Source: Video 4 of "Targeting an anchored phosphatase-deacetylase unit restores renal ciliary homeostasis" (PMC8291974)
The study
The authors use mouse inner medullary collecting duct (mIMCD3) cells, either wild type, lacking the anchoring protein AKAP220, or carrying AKAP220 that cannot anchor protein phosphatase 1, to test what this signalling complex does in primary cilia and the actin cytoskeleton.

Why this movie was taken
It is the wild-type member of a set of three photobleaching (FRAP) movies; the other two show the mutant lines. Living cells stably express the ciliary marker Arl13b-GFP (shown in grey scale) from a lentivirus and were kept in 0.1% serum for 24 h. Imaging was on an OMX SR super-resolution microscope with a 60x oil objective at 37°C. According to the methods, five images were taken before a 0.1 s, 488 nm laser pulse to a spot at the cilium tip, then 350 time points at 10 ms steps. Single panel; no clock or scale bar is visible in the two frames seen, and which end is the tip is not marked.

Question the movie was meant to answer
How does the Arl13b-GFP signal in a wild-type cilium behave over time after part of it is bleached?

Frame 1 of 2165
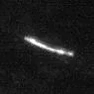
The wild-type collecting duct cell carries a primary cilium, a single antenna built on a microtubule axoneme that grows from the basal body and is sheathed in its own membrane. Serum starvation favours cell-cycle exit and so cilium assembly. From other work, Arl13b is a small GTPase held on the inner face of the ciliary membrane by palmitoylation, and the transition zone at the base helps keep it concentrated there. Here Arl13b-GFP fills one gently curved cilium almost end to end, while the surrounding cell is nearly dark, so the marker is strongly enriched in the cilium.

The cilium appears intact and not yet bleached, as expected for an image before the pulse. Its signal is uneven: the half that ends in a taper holds at least a quarter more marker per unit length than most of the other half, which carries a small terminal spot set off by a dimmer stretch. The taper itself is short, about the last tenth of the cilium. Membrane patches, uneven Arl13b binding or a slight tilt out of focus could give this profile, and it does not tell us which end is the tip.

Bleaching the tip will test whether Arl13b is mobile. Diffusion along the membrane should refill the tip while draining the unbleached shaft. Supply from the cell body would have to pass the base, probably too slowly to matter within seconds: other ciliary membrane proteins did not recover detectably when a whole cilium was bleached (PMC3736543). Tightly held Arl13b would leave the tip dark.

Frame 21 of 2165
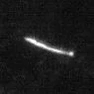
The cilium still appears unbleached: Arl13b-GFP runs along its whole length, neither end has gone dark, and the shaft has not shortened. The file repeats each recorded image for about six frames, so this is still among the few images before the pulse.

What varies is the fine pattern of the marker. The bright patch inward of the terminal spot loses about a fifth of its signal and merges into a smoother taper, while the terminal spot keeps its brightness to within about a tenth and ends rounder. This weakens the earlier idea of fixed membrane patches there, although the terminal spot itself persists. At 10 ms steps, membrane diffusion at rates typical of ciliary proteins would carry Arl13b only about a tenth of a micrometre over this interval, so photon noise or slight bending through focus probably contributes much of the change. Such fluctuation sets the baseline that any real bleach or recovery must exceed.

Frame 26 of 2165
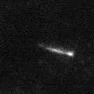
The laser pulse has now bleached Arl13b-GFP at the end of the cilium opposite the terminal spot. Roughly the outer third has dropped to background in one abrupt step, a faint remnant borders it, and the next stretch of shaft is clearly dimmer. The cilium has probably not shortened or swung out of focus: the surviving shaft and terminal spot hold their positions, and axoneme disassembly typically takes minutes. The axoneme and membrane are presumably still there, carrying GFP that no longer fluoresces.

Since the methods aim the pulse at the tip, the dark end is probably the tip and the terminal spot probably lies at the base.

The signal loss grades along the shaft. At typical ciliary membrane diffusion rates, Arl13b would move only a few tenths of a micrometre during a 0.1 s pulse, so spread of the laser light probably explains most of the wider dimming. No refilling of the tip is visible yet. The still-bright Arl13b-GFP near the spot is the nearest pool that could supply it.

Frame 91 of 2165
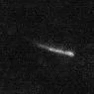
Arl13b-GFP is beginning to spread back into the bleached tip, so at least part of the pool is mobile along the ciliary membrane. The dimmed stretch bordering the dark zone fills in as a continuous taper, and a very faint trail from it now runs further tipward. Though near the noise limit, that trail recurs over much of the interval, unlike the flicker before the pulse. The far tip stays almost dark.

Recovery that fades with distance from the bright shaft fits diffusion from the neighbouring unbleached membrane. GFP returning from a reversible dark state would be expected to brighten in place and probably explains less of the pattern, but could contribute. Motor-driven trains might appear as discrete moving spots, and none can be followed here.

The probable basal spot looks broader and less intense, as expected if the proximal pool is being drained, but it flickers too much to be sure. If the pace estimated earlier holds, only about 0.1 s has passed, so this is the earliest recovery and cannot yet reveal an immobile fraction.

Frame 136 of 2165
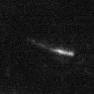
Arl13b-GFP continues to reach the bleached tip. The faint signal becomes visible progressively farther out, leaving a dim but nearly continuous trail through much of the dark zone. The outermost fifth of the cilium, empty after the pulse, now holds about 3% of the signal, against more than 20% before it.

Within the surviving shaft, the marker gathers instead of levelling. The stretch bordering the dark zone loses about a third of its signal, while a peak just inside the probable basal spot gains about a quarter and the spot itself dims a little. Total signal hardly changes, so imaging bleach does not explain this, and free diffusion should not steepen the gradient. Slight bending through focus or brief clustering of Arl13b is more likely.

Beads appear along the trail, but none keeps its identity long enough to show motor-driven transport, and exchange is far from complete. At the assumed pace, only about 0.2 s has passed since the bleach. For a cilium a few micrometres long, that spread is rather far for typical membrane diffusion. The true interval between images may therefore be longer than 10 ms, or GFP recovering from a dark state may contribute more than I suggested.

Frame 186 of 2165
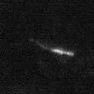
Arl13b-GFP makes little net progress into the bleached tip over this interval. The faint trail still reaches the far end but is no brighter than before, and its breaks and beads come and go without any bead moving steadily as motor-driven cargo might.

The marker redistributes more visibly within the surviving shaft. The single peak just inside the probable base gives way to a more even, patchy band whose bright edge lies slightly farther tipward, with the stretch behind that edge gaining about half again. The change builds over several successive images and exceeds the image-to-image noise, so Arl13b spreading along the membrane or a slow bend through focus is a better reading than photon noise. The shortening of the bright region I described earlier has largely reversed, so it was a passing concentration rather than drainage into the tip.

The edge between bright shaft and dim trail remains steep, whereas free diffusion should gradually blur it. At the assumed pace only about 0.1 s has passed, enough for perhaps 0.2 µm of spread, so the steep edge does not yet imply bound Arl13b. An early faint trail that then levels off makes some quick GFP dark-state recovery more plausible, with slower membrane exchange still to come.

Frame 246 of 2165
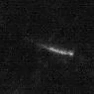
Arl13b-GFP is now spreading across the boundary between the unbleached shaft and the bleached zone. The steep edge softens about midway through the interval. From then on the bright shaft runs into a continuous taper, with more signal in the stretch just beyond the old boundary. Over the same period the shaft loses its strong peak and becomes more even. Bleaching by the imaging light could dim the shaft but could not brighten its neighbour, so the paired change fits lateral diffusion along the ciliary membrane, though slight tilting of the cilium could contribute.

This is the blurring that a mobile pool should produce, and it strengthens membrane exchange over GFP dark-state recovery as the source of this newer signal. The far tip has not gained and remains near background, as expected if it is farthest from the supply. The probable basal spot stands apart and then partly merges with the shaft. The stretch nearest the base, which held about half the signal just after the pulse, now holds about 43%, while the outer shaft and tip have gained, a first sign that the proximal pool is being drawn down.

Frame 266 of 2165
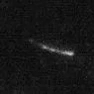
Arl13b-GFP continues to enter the proximal part of the bleached zone. The stretch beyond the old boundary brightens early and stays brighter, ending in a distinct patch, while the mid-shaft becomes dimmer and broken. This fits mobile Arl13b exchanging along the membrane. However, at 10 ms per image only about 35 ms has passed, which would allow roughly 0.1 µm of diffusion, and the bright edge seems to advance farther. Either the images are more widely spaced or focus and photon noise exaggerate the step.

The leading patch ends up slightly nearer the probable base than it first appeared, so it gives no evidence of tipward motor transport. Farther out, a faint spot becomes clearer beyond a dim gap. Simple diffusion should give a smooth gradient, so this could be Arl13b held locally near the tip, or noise; it must persist to count as recovery. The probable basal end remains the brightest region, but the shaft just inside it has dimmed, which fits continued drawing on the proximal pool.

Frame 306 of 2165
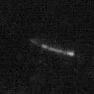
Arl13b-GFP holds its gain in the proximal part of the bleached zone and now lies more evenly along the shaft, as expected if a mobile pool is flattening its gradient along the ciliary membrane. The broken mid-shaft fills into a nearly continuous band, but the front does not clearly advance. The leading patch blends into a smooth taper, then stands out again in almost the same place, so it is not moving cargo; slightly slower local exchange or focus could explain its return.

The far tip keeps a weak signal that recurs through the interval and ends as a dim, continuous stretch rather than a spot. This supports some real tip recovery and weakens my suggestion of Arl13b held at one site there. The tip is still much dimmer than the shaft, so exchange remains incomplete, and an immobile fraction cannot yet be judged.

The probable base stays brightest, but the stretch around it has lost about a third of its signal since the pulse, roughly twice the fractional loss of the whole cilium. Uniform imaging bleach cannot produce that difference, so the proximal pool is probably supplying the outer membrane.

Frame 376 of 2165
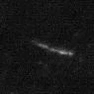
Arl13b-GFP spreads a little farther into the bleached zone, and its gradient along the ciliary membrane becomes slightly shallower. The dim gap beyond the leading patch fills early and mostly stays filled, so by the end a broader band reaches farther tipward before fading into the tip. The patch widens and shifts back and forth rather than travelling steadily, which fits diffusion better than motor-driven cargo. The far tip brightens briefly, then returns toward its weak level, so it shows little lasting gain.

The probable basal spot is strong at first, but from about midway it is dimmer, and the signal just inside it often matches or exceeds it. The two changes nearly cancel, so the stretch nearest the base keeps about the same share of the signal. The spot's dimming here is therefore marker shifting just inside the base, or a small focus change, rather than new supply to the tip.

At the assumed pace, about 0.6 s has passed since the bleach. A remaining deficit at the far tip is therefore expected even for fully mobile Arl13b, and does not show an immobile fraction.

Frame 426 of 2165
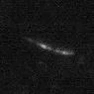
Arl13b-GFP is now nearly as concentrated in the once-dimmed outer shaft as in the shaft near the probable base, so exchange along the ciliary membrane has largely levelled these two stretches. The outer patch strengthens from about midway and ends as bright as any part of the cilium, while the signal between it and the proximal shaft stays thin.

Diffusion on a uniform membrane cannot pile marker above its source. Arl13b may therefore linger in the patch, perhaps through local binding or membrane shape, but a tilt bringing that stretch into focus could look the same. The patch breaks up, merges and shifts both ways, so motor transport remains unsupported.

Farther out, a faint trail becomes more continuous and reaches closer to the original tip, a modest gain that fits late arrival at the most distant membrane. The probable basal spot has merged into the shaft and ends dim. The stretch around it now holds about a third of the signal, against half just after the pulse, while total signal stays level over this interval, so this is transfer away from the base rather than imaging bleach.

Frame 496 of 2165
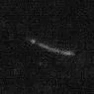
Arl13b-GFP is now spread almost evenly along the shaft, and the distal membrane has regained clear signal, so mobile marker has probably reached most of the bleached zone. The outer patch holds its place for over half the interval, then loosens into a smooth, dimmer band. This argues against the lasting retention there that I suggested earlier; brief binding or a passing tilt into focus fits better.

Nearer the tip, a weak signal recurs at about the same site and ends as a spot as bright as the shaft. The outermost fifth of the cilium now holds about 12% of the signal, over half its share before the pulse. The spot's final jump follows the patch's dispersal, but at the assumed pace that takes only about 40 ms, too little for diffusion or known ciliary motors to carry much marker between them. Local trapping of Arl13b, focus or noise could contribute, so the spot must persist. The outermost tip remains faint.

The probable basal end brightens slightly near the close, but the stretch around it keeps only about a third of the signal, so the loss from the proximal pool has lasted.

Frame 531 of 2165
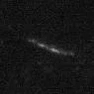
Arl13b-GFP now reaches almost to the original tip, so mobile marker has probably entered even the membrane farthest from the unbleached pool. The spot near the tip lasts through the first third of the interval, then broadens and weakens into a faint band that extends farther outward. The signal there returns in changing shapes and stays dimmer than the shaft, with about 60% of its share before the pulse. The recovery therefore looks real but incomplete, and the spot's dispersal argues against the lasting local trapping of Arl13b I raised earlier.

Along the shaft, Arl13b-GFP is nearly even midway through the interval, then breaks into two brighter patches, one in the once-bleached outer stretch. Earlier bright points also jump between sites without a steady course, so flicker or brief clustering fits better than motor-driven cargo.

The probable basal end finishes dim again, and the stretch around it falls to about 27% of the signal, approaching its share before the pulse. The proximal pool has thus given up most of the excess the bleach left it with. The weaker tip signal cannot yet be assigned to an immobile fraction.

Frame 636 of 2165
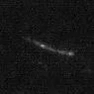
Arl13b-GFP keeps a nearly level distribution along most of the shaft, as expected once exchange along the ciliary membrane has largely evened out the mobile pool. The marker twice smooths into an almost continuous band and twice breaks into patches, with no steady drift that would suggest motor-driven cargo.

The clearest trend is at the probable base, where the terminal spot brightens about midway and stays bright to the end. The stretch around it regains some share, from about a quarter to a third of the signal, still well below the half it held after the pulse. A return to focus is likely, though Arl13b may also favour that membrane; entry from the cell body seems too slow for roughly 0.2 s.

The outer patch disperses but re-forms near the same site, ending as a compact spot. Brief local binding or membrane shape could favour that site, as could the plane of best focus. The tip loses part of its recent gain, and its signal ends faint, although the trail reaches farther outward in the last image. About 1 s after the bleach, the remaining tip deficit still does not establish an immobile fraction.

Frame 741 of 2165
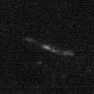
Arl13b-GFP keeps redistributing along a ciliary membrane that is already partly refilled, with little further net recovery. The outer patch loosens into a broader band, and its strongest part then settles slightly nearer the probable base and sharpens into a compact patch by the end. Some enrichment of the outer shaft lasts throughout, and its peak steps baseward once, then holds or drifts slightly back, so it does not travel like motor-driven cargo. Brief clustering or a tilt through best focus could produce it, and the shift weakens the idea of one fixed binding site.

The probable base stays bright at first, then dims from about midway, so the strengthening I noted last time was temporary and gives little evidence that Arl13b favours that membrane.

The distal membrane keeps a weak signal, ending as a faint band beyond a dim gap. Before the pulse this end held as much marker as any part of the cilium apart from a short terminal taper, so the dimness is a real deficit and not its normal profile: the outermost fifth has only about half its former share. About 1.2 s after bleaching, at the assumed pace, slow exchange could still account for that, so it does not require an immobile fraction.

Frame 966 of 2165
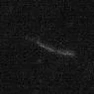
Arl13b-GFP now forms a nearly even band along most of the shaft, as expected for a mobile pool close to equilibrium along the ciliary membrane. The outer enrichment lasts through most of the interval as a broadening patch, then flattens and has not re-formed by the end. Small bright points appear later along the shaft and at the probable base, but none lasts or travels steadily. The patch was therefore more likely a temporary enrichment or focus effect than stable binding.

The distal membrane keeps a weak signal. It briefly joins the shaft as a continuous taper, then ends fainter than at the start, so there is no net tip gain. As the tip and outer patch lose signal, the stretch nearest the base gains, from about a quarter to over a third of the total. Total signal falls only slowly, so much of the change is redistribution within the cilium, or a slight tilt that brings the base into focus and the tip out of it, with imaging bleach contributing less. At roughly 1.6 s after the pulse, at the assumed pace, the remaining deficit still does not demonstrate an immobile fraction.

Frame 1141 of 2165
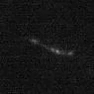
Arl13b-GFP has refilled enough of the bleached zone that a distal patch now rivals much of the shaft. For most of the interval the marker forms a fairly even band that fades weakly toward the tip. Late on, it breaks into a patch within the once-bleached zone and a brighter one mid-shaft, joined by a thin stretch. The distal patch holds its place in the last two views, so it shows no motor-driven travel.

Free diffusion should even out such peaks, so brief clustering of Arl13b or local membrane shape could contribute. A focus change is at least as likely: a faint spot beside the cilium, perhaps a vesicle in the cell body, had been present since before the pulse and is lost as the patches sharpen.

Total ciliary signal stays level while the mid-shaft brightens and its neighbours dim, so the change is one of distribution or focus, not gain. The probable base brightens early, then fades. The outermost tip remains faint about 1.9 s after the pulse, at the assumed pace, with the outermost fifth at a little over half its share before the bleach. Focus changes of this size prevent a judgement of an immobile fraction.

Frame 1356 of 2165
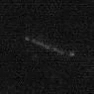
Arl13b-GFP has now largely evened out along the ciliary membrane, and the outermost bleached stretch carries signal close to that of the neighbouring shaft. The distal patch and mid-shaft peak disperse in stages, leaving a dimmer, broken but fairly level band. Meanwhile weak signal recurs near the original tip through the second half of the interval, ending as a compact spot beyond a narrow gap. The recurrence supports real refilling there, while the spot's final shape could be focus or noise.

My earlier description of the outermost tip as persistently faint no longer fits once it is judged against the shaft: the outermost fifth has regained about 70% of its share before the pulse. At about 2.2 s after the pulse, at the assumed pace, any immobile Arl13b is therefore probably a minor part, though noise and focus prevent measuring it.

The shaft's lower peak brightness fits both redistribution and some imaging bleach. The probable basal spot dims and returns, ending brightest, but the stretch around it still holds only about a third of the signal, so the lasting transfer from the proximal pool stands. No bright point travels steadily like motor-driven cargo.

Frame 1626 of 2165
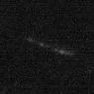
Arl13b-GFP is probably close to its steady distribution along the ciliary membrane, with exchange continuing. The marker reaches the original tip throughout. There it broadens into a band about as bright as much of the shaft in the first half, when the outermost fifth holds about 20% of the signal, nearly its full share before the pulse. It then contracts to a spot and fades to a weak trail. The tip spot I treated cautiously last time therefore reflected real refilling, although its shape was transient.

The more sustained change is near the probable base: the terminal spot merges inward, and the stretch just inside it is the brightest or among the brightest from the first third onward, while the mid-shaft is thin and often broken. The level profile I described last time was thus temporary. This proximal excess does not match the profile before the pulse, when the distal half was the brighter. The cilium has also straightened slightly, its mid-shaft shifting sideways by about 3% of its length, so bending through focus is a likely contributor. About 2.6 s after the pulse, at the assumed pace, near-complete tip refilling leaves little room for immobile Arl13b, although the later weakening shows how far focus and noise limit that estimate.

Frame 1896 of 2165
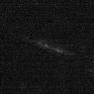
Arl13b-GFP remains close to its steady distribution along the ciliary membrane, with no clear further net recovery. About a third of the way through, the marker forms a nearly continuous band from the original tip to the probable base, and the once-bleached membrane is about as bright as much of the shaft. This again fits a largely mobile pool. The proximal excess does not last, so it was more likely a transient fluctuation or focus change than a steady preference for that membrane.

The cilium then looks dimmer overall, losing about a fifth of its signal over the interval, as cumulative imaging bleach would produce. By the end, signal is concentrated in two mid-shaft patches while both ends are faint. Simple exchange would not be expected to empty both ends together, so bending or tilting through focus is likely; the cilium continues to straighten slightly. A faint loop beside the outer patch appears only at the end and is not evidence of branching or vesicle release.

About 3.1 s after the pulse, at the assumed pace, a small immobile fraction still cannot be excluded.

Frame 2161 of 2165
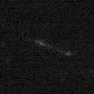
Arl13b-GFP ends the recording redistributed along the ciliary membrane, with no further net recovery at the tip over this interval. Early on, the marker again forms a nearly continuous band from near the original tip to the probable base. The basal region returns and finishes as a bright spot, which supports focus rather than loss of protein as the reason both ends looked faint last time. The faint loop is gone at once, so it was probably noise.

The outer shaft, dimmed after the pulse, is among the brightest stretches throughout and gains share to the end, passing the share it held before the pulse, while the middle is often thin. Earlier outer enrichments peaked at other sites, from just behind the tip to nearly mid-shaft, so a fixed binding site is unlikely. Bending through focus, brief clustering, or chance fluctuation among the few molecules still fluorescent remains plausible.

About 3.5 s after the pulse, at the assumed pace, wild-type Arl13b-GFP looks largely mobile and probably refills the tip mainly by lateral exchange. The outermost tip ends weak, so a small immobile fraction is neither shown nor excluded.

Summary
The primary cilium concentrates Arl13b-GFP in the membrane around its axoneme. Before the pulse, the marker filled the cilium almost end to end and was brightest in the distal half (frame 1). By frame 26, the pulse had bleached roughly the outer third, probably the tip, dimmed the adjoining shaft and removed over half of the total signal.

The file holds 361 distinct images, each shown for six frames; times assume 10 ms per image. By about 0.27 s (frame 186), a faint trail crossed the dark zone beyond a still steep edge. By about 0.67 s (frame 426), the outer shaft had brightened, and the stretch nearest the base had fallen from half to a third of the ciliary signal. Mobile Arl13b exchanging along the membrane explains both; uniform imaging bleach would not change these shares. By about 1.6 s (frame 966), the marker formed a dim, nearly even band that thinned toward the tip. The tip gained again later, most clearly around frames 1417–1524. Patches then came and went to the end (frame 2161), while total signal fell to under a third of its level just after the pulse. No steadily moving particle revealed motor transport.

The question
Largely answered for this cilium. After the bleach, Arl13b-GFP returned progressively from the unbleached shaft while the proximal pool was drawn down, so most of the wild-type pool is mobile along the ciliary membrane. Frames 26, 186 and 426 show this best.

As a share of total signal, the outermost fifth rose from nothing to about 12% by frame 496 and briefly to about 20% around frames 1417–1524, against 22% before the pulse, but ended near 11%. Its rise fits a time constant of roughly 90 images, or 0.9 s at the assumed pace. These values are approximate: the brightest pixels were saturated before the pulse, and noise and slow bending through focus move the signal about. A small immobile fraction is neither shown nor excluded.

In the two mutant movies, the bleached tip also refills, and in all three cilia it regains very roughly three quarters of its lost share. The mutant cilia are brighter and were bleached over different lengths, so one cilium per line cannot show whether AKAP220 affects this mobility.

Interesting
1. Arl13b-GFP repeatedly piles up in the outer shaft (frames 426, 741, 2161) or nearer the tip (frame 1141), but at different sites, so one fixed binding site is unlikely. The fluctuations are about a third of the local mean here, against 5–6% in the brighter mutant cilia, so low signal and few fluorescent molecules probably explain much of them; the cilium also slowly straightens, which can shift focus. Moderate confidence. Image with an inert membrane marker, in several wild-type cilia of matched brightness.

2. Arl13b-GFP refills unusually fast if each image is 10 ms. For a cilium of about 4 µm (assumed), the recovery implies roughly 1–3 µm²/s, several-fold above the 0.25 µm²/s measured for the ciliary receptor SSTR3 (PMC3736543); worm ARL-13 recovers with a half-time near two minutes (PMC3854969). The true intervals could be longer, or a soluble or dark-state fraction could contribute. Low to moderate confidence. Check the original timestamps and bleach a whole cilium uniformly to measure dark-state recovery.

3. The cilium loses most of its signal by the end without visible replenishment from the cell body. This fits a nearly closed pool behind the transition zone, with imaging bleach causing the loss; worm ARL-13 likewise hardly recovers when the whole cilium is bleached (PMC3854969). High confidence about the loss, low about the barrier from this movie alone. Bleach the whole cilium, follow it for minutes with sparse imaging, and repeat in transition-zone mutants.

